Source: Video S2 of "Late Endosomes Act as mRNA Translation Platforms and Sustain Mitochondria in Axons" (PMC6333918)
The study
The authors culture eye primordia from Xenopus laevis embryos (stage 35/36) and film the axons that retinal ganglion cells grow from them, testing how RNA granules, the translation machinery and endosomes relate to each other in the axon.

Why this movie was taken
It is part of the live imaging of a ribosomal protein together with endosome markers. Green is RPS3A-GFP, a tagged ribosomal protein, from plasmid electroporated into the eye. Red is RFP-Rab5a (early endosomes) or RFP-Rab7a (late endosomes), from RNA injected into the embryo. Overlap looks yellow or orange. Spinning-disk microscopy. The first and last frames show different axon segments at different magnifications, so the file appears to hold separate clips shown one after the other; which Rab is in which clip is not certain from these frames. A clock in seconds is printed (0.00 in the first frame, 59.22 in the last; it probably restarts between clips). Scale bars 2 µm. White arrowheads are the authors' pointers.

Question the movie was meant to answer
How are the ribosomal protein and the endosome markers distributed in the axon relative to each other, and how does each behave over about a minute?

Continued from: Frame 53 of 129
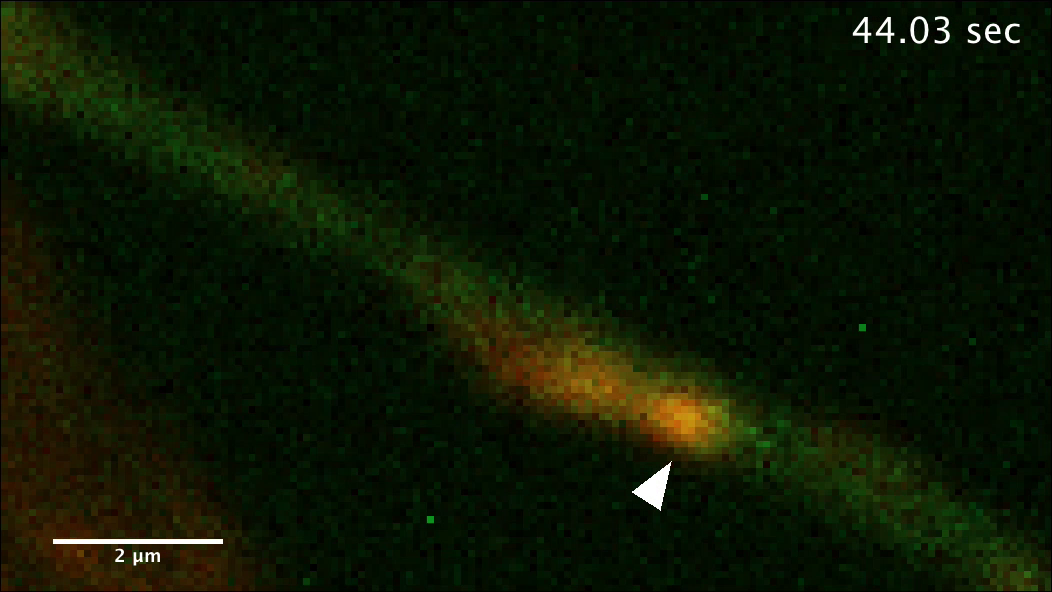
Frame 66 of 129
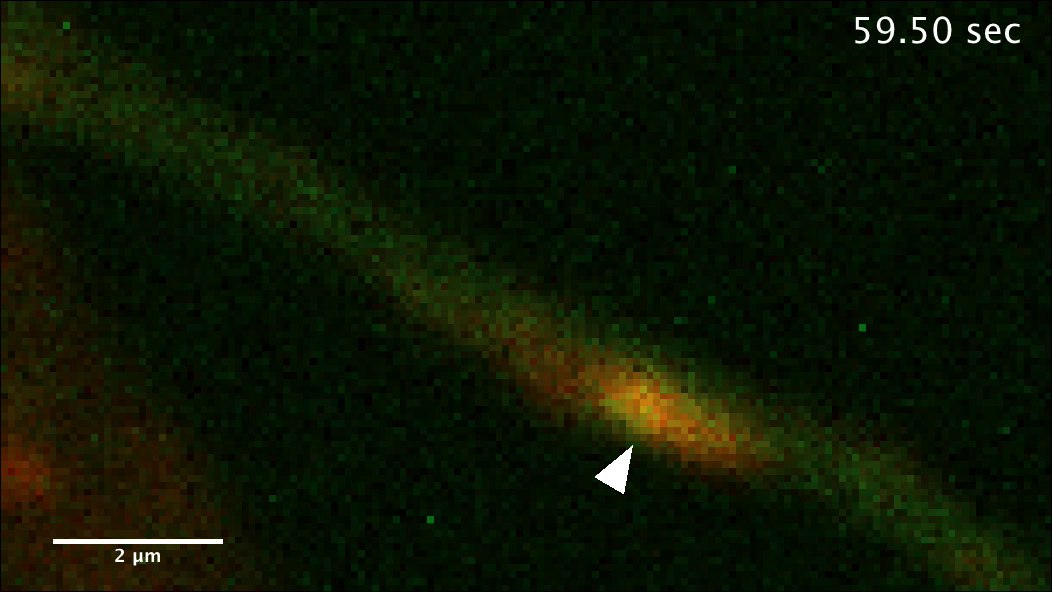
The marked endosome stops making long runs once it meets the trailing compartment. Over about 15 s its RPS3A-rich peak shifts only a few tenths of a micrometre between sampled moments, ending about 0.5 µm farther back, so crowding or tethering is probably holding it. Shorter excursions could be missed.

The compartments seem to rearrange instead. The trailing Rab compartment closes in, and by 48.79 to 51.17 s the Rab-positive material rounds into a bulge about 1.3 µm across, as if organelles were squeezed side by side and stretching the axon. By 54.74 s the bulge has flattened, and a Rab-rich, relatively GFP-poor extension about 1 µm long lies on the forward side, with a dimmer one behind. The trailing compartment may have slipped past the marked one, or the two may have fused and elongated; these frames cannot decide.

RPS3A stays concentrated with Rab throughout this slow phase, when exposure delay matters least. That supports an association lasting about a minute, though with compartments this close, which one carries the RPS3A is uncertain.

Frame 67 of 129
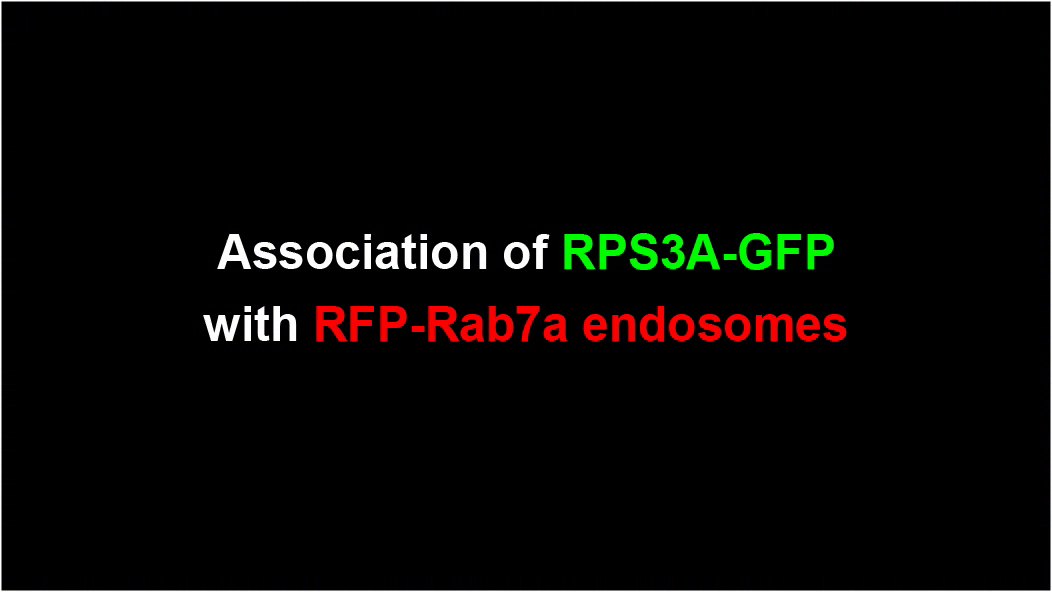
The axon is not shown in this frame: a title card introduces RPS3A-GFP with RFP-Rab7a, so the next clip should show late endosomes. The axon followed so far was introduced as RFP-Rab5a, so its marked compartment was an early endosome. At 59.50 s, its RPS3A-rich material still overlapped Rab5a after repeated runs, reversals and crowding. That supports a lasting association, while the word "association" on the cards is the authors' interpretation, not added evidence.

The comparison matters because early endosomes can mature into late ones by exchanging Rab5 for Rab7. If ribosomal material also accompanies Rab7a compartments, it may bind both stages or persist through maturation, though separate clips cannot show the conversion itself. In mouse hippocampal axons Rab5 endosomes move both ways with a retrograde bias, whereas in motor neurons Rab7 carriers moved retrogradely and Rab5 was reported as stationary (PMC6385319). A slow or stationary Rab7a compartment would test association with less distortion from exposure delay.

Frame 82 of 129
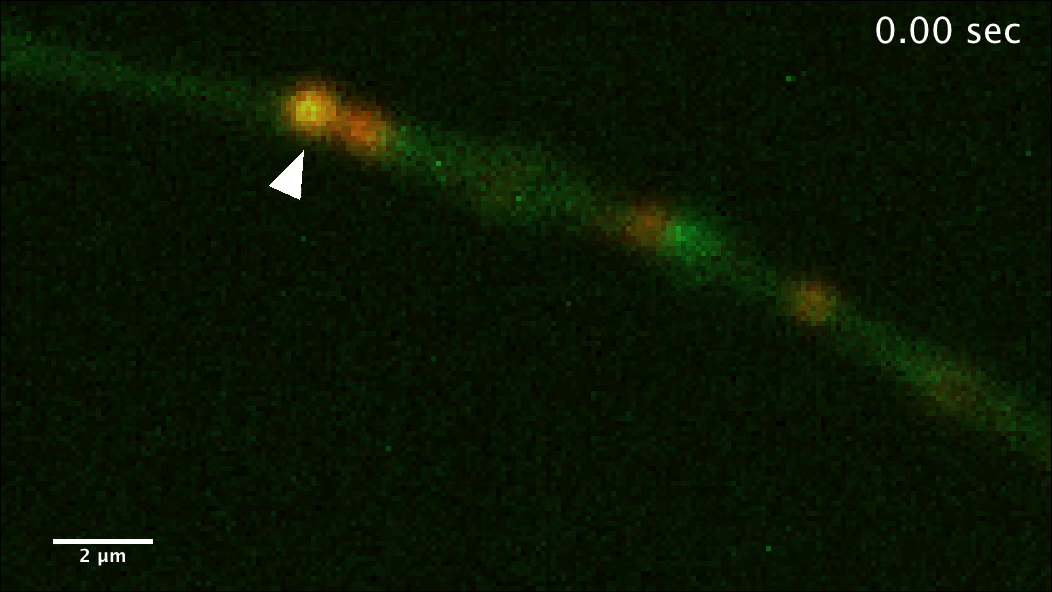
A different axon is now shown, and by its title card its Rab signal is RFP-Rab7a, so these are late endosomes. At time zero the marked one, well under 1 µm across, is rich in RPS3A, and the two signals are nearly concentric. A second Rab7a compartment touches it, about 1.1 µm away centre to centre, with strong Rab but clearly less RPS3A. That contrast argues against bleed-through between channels, and suggests that ribosomal material collects on some late endosomes and not others.

Farther along the shaft, an RPS3A-rich patch lies about 0.9 µm from a dimmer Rab7a compartment. It may be a ribosomal granule docked beside the endosome or independent of it. One cargo split by the exposure delay inferred earlier is also possible, as is cytoplasm pooled in a slight swelling. Another small Rab7a compartment carries modest RPS3A.

Ribosomal material can therefore coincide with Rab7a too, but only shared movement, or overlap that lasts, would show attachment.

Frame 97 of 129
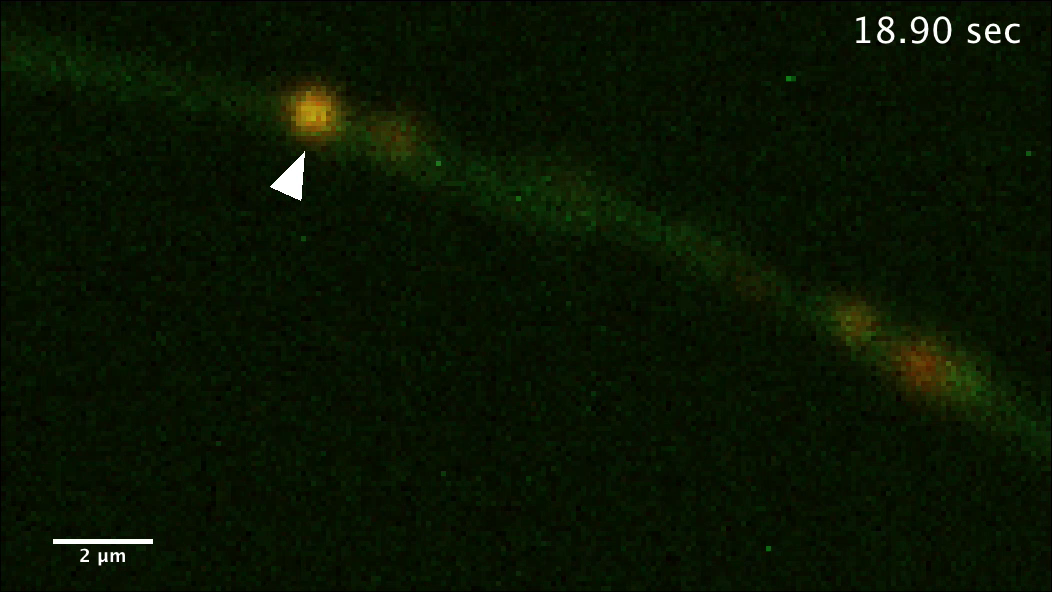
The late endosomes here move independently. The marked one oscillates and settles with its RPS3A-rich material, while its brighter neighbour leaves at high speed. The marked Rab7a peak backs off about 1.5 µm by 2.52 s, reverses, and runs about 2.9 µm the other way by 7.56 s, reaching 0.9 µm/s. It then returns and stays within about half a micrometre until 18.90 s. The diffuse RPS3A-filled swelling nearby stays put, so motors probably moved the endosome within a stationary axon. RPS3A spreads about 0.8 µm toward the coming run at 3.78 s but is concentric at rest, again fitting later GFP exposure and retained attachment.

The neighbour that touched it runs about 11 µm along the axon by 6.30 s, averaging nearly 2 µm/s, past a small compartment that stays nearly fixed. It carries a weaker RPS3A peak, blurred by this motion, so its RPS3A-poor look at time zero is weak evidence for selective association.

The separate RPS3A patch was probably also one moving cargo: its Rab7a compartment reaches it and overlaps it by 2.52 s. A faint Rab7a compartment trails behind the marked one from 3.78 s, and one emerges on its other side from about 16 s, about 1.8 µm away by 18.90 s. It may have passed by without fusing.

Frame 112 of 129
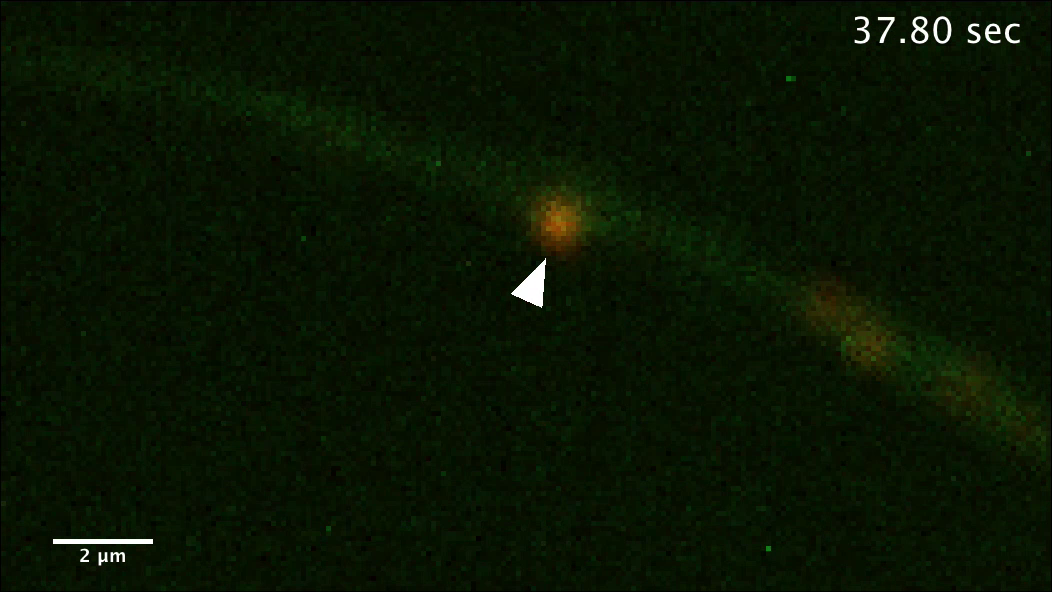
The marked late endosome switches from slow drift to a long reversed run, and its RPS3A-rich material appears to go with it. Rab7a drifts back about 1.5 µm by 22.68 s and pauses until 27.72 s with RPS3A overlapping well, then moves about 2.8 µm more by 31.50 s. It reverses and covers about 8.4 µm by 35.28 s, averaging 2.2 µm/s, then slows to about 0.5 µm/s as it enters the swelling. A small Rab7a compartment farther along stays within a few tenths of a micrometre throughout, so this is motor-driven transport, not axon sliding.

RPS3A leads by about 0.4 µm at 28.98 s, and by 31.50 s lies about 1.6 µm toward the coming run, smeared. Later GFP exposure explains both. A shed granule is less likely: no bright focus remains there, and RPS3A overlaps Rab7a again at 37.80 s, though more dimly, from motion blur, bleaching or partial loss.

The faint neighbour moves steadily the opposite way at about 0.3 µm/s while the marked one pauses and backs off, so it was not tethered to it. It goes through the swelling, then speeds up and reaches the small stationary compartment by about 38 s.

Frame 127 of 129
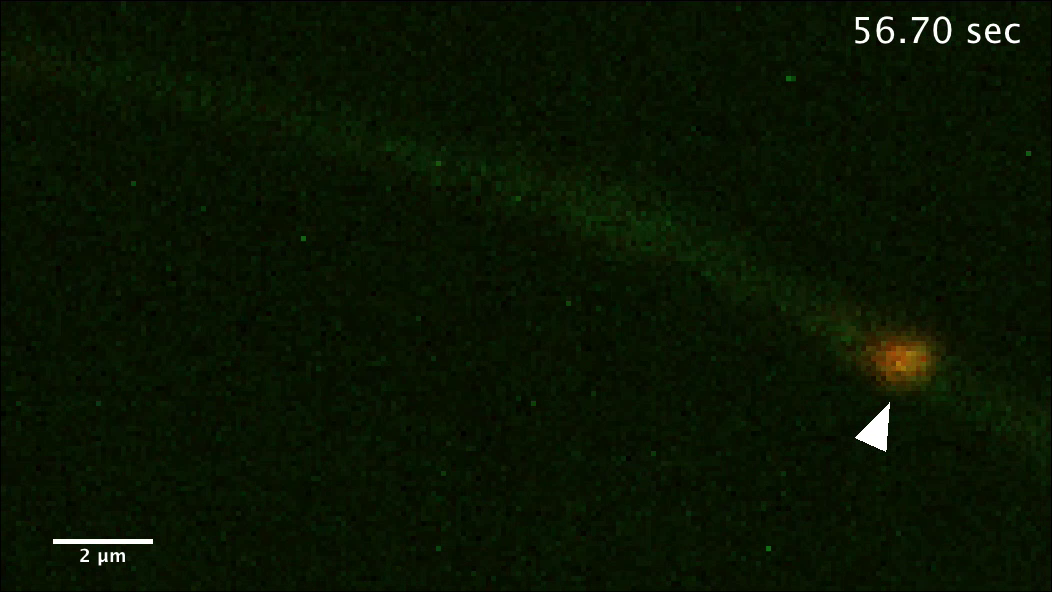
The marked late endosome makes one more fast run, then brakes, keeping its RPS3A-rich material. Rab7a shifts only about 0.5 µm by 41.58 s, covers 4 µm by 44.10 s (about 1.6 µm/s, motor speed), and barely moves by 46.62 s. It advances 2 µm more by 50.40 s, then nearly stalls.

RPS3A is weak on the endosome at 41.58 s and smeared about 1 µm toward the coming run, as later GFP exposure predicts. It overlaps Rab7a again by 46.62 s and shines strongly at 50.40 and 54.18 s. This recovery makes the bleaching or partial loss I raised earlier unlikely. A broad, dim RPS3A patch without a clear Rab7a focus remains behind, probably cytoplasm in a slight swelling.

The compartments ahead shift individually and are no longer distinct by 50.40 s; they may have left the field or joined the marked one. RPS3A thus appears to accompany Rab7a through repeated runs, though this does not show translation.

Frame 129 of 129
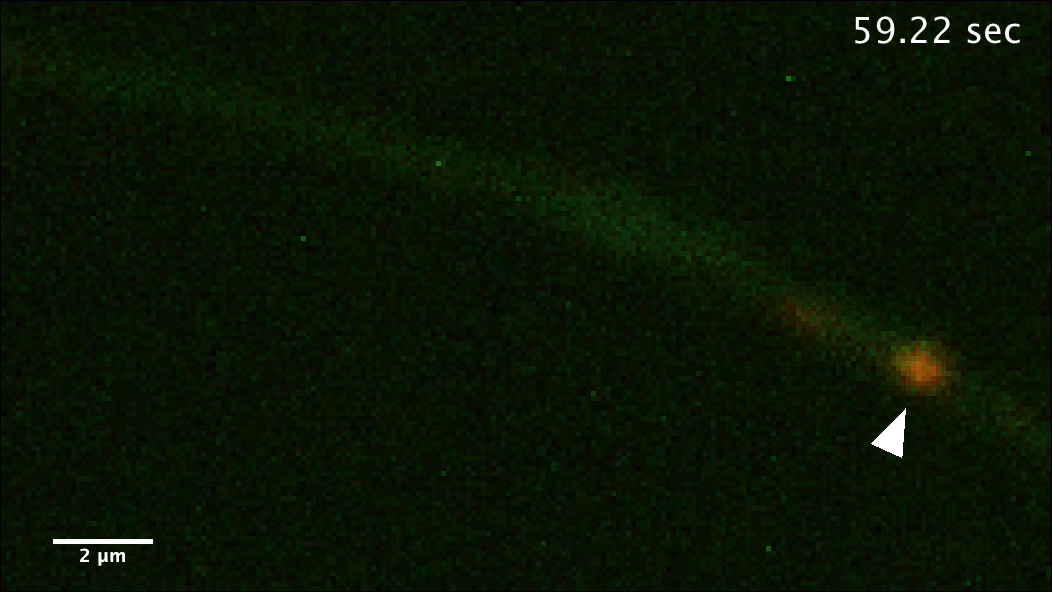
The marked late endosome stays nearly parked, and a fainter Rab7a compartment separates from it. The marked one creeps only about 0.4 µm forward in 2.5 s, well below its earlier run speeds, with RPS3A still concentrated on it and the two peaks within about 0.1 µm. The fainter compartment begins as a shoulder on its rear side, lies about 2.0 µm behind it by 57.96 s and 2.4 µm by 59.22 s. They were therefore not firmly tethered. It may be a neighbour that had joined without fusing, one merely passing, or a piece released by fission. It carries little RPS3A above the shaft level.

The close overlap at near rest is what one cargo imaged in two successive exposures would show.

Across both clips, RPS3A repeatedly returned to overlap with a moving Rab-positive compartment, supporting association that lasts about a minute. Whether these are assembled, translating ribosomes needs other evidence.

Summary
Retinal ganglion cell axons carry ribosomal protein and endosomes far from the cell body, where other work shows local protein synthesis. In both clips RPS3A fills the shaft diffusely and also concentrates on one marked endosome. In the first clip (Rab5a, by its title card), that early endosome stays nearly in place for about 8 s. It then runs and reverses repeatedly at about 0.7 to over 1 µm/s, as expected of opposing microtubule motors. It meets one neighbour at 32 to 38 s and a trailing compartment at about 44 s, then makes no clear long runs through 59.5 s. In the second clip (Rab7a), the late endosome oscillates over about 3 µm in the first 10 s, while a neighbour runs about 11 µm away at nearly 2 µm/s. The marked one drifts and pauses, backs off from 28 s, then runs about 8 µm at 2.2 µm/s from 31.5 to 35.3 s and 4 µm more at 42 to 44 s. It advances again by 50 s and nearly parks by 59 s. RPS3A separates from Rab during fast motion and overlaps it again at rest, probably because GFP was exposed later.

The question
The movie answers it partly. RPS3A is both diffuse and focal, and its brightest focus coincides with a marked Rab compartment (frames 16 and 82). Other Rab compartments have less, in differing amounts. The focus and endosome change place together through reversals and pauses (frames 29 to 53 for the first clip, 97 to 127 for the second), overlapping within about 0.1 µm in most slow phases. That supports lasting association with both compartment types. Apparent separations (frames 24, 42, 107) are best explained by exposure timing: in each clip the RPS3A offset correlates better with Rab's next step than its last (0.79 against 0.42 in the first, 0.49 against 0.03 in the second). A tethered granule is still possible. One chosen compartment per clip gives no frequency, and neither assembled ribosomes nor translation is shown.

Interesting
1. Endosomes differ in RPS3A load by degree. In the first clip the neighbour carries a travelling RPS3A peak about 40% as strong as the marked one's, while the trailing compartment shows little beyond possible RFP spillover. Cargo or maturation state may set the load; elsewhere, the Rab5 effector complex FERRY brings transcripts and ribosomes to early endosomes (PMC13601600). Confidence is moderate, because motion, spillover and brightness affect the comparison. Simultaneous two-camera imaging with RNA and large-subunit markers, across many endosomes, would test it.

2. The shaft swells around the trailing compartment, from about 0.7 to 1.1 µm, and the swelling moves with it (frames 46 to 53), so bulky cargo may stretch a thin axon, and crowding could slow transport. The travelling bulge is fairly secure; the mechanical cause is a guess. A membrane marker, and altering actomyosin tension while tracking cargo speed, would test it.

3. Compartments meet, then travel together, stall or part. The first marked one lost its long runs after an encounter, and a fainter Rab7a compartment left the second at 58 to 59 s. Contacts could permit tethering, fusion or fission, or be simple passing. Confidence is low, since the optics cannot resolve the membranes. Content-mixing dyes, or correlative electron microscopy, would distinguish these.

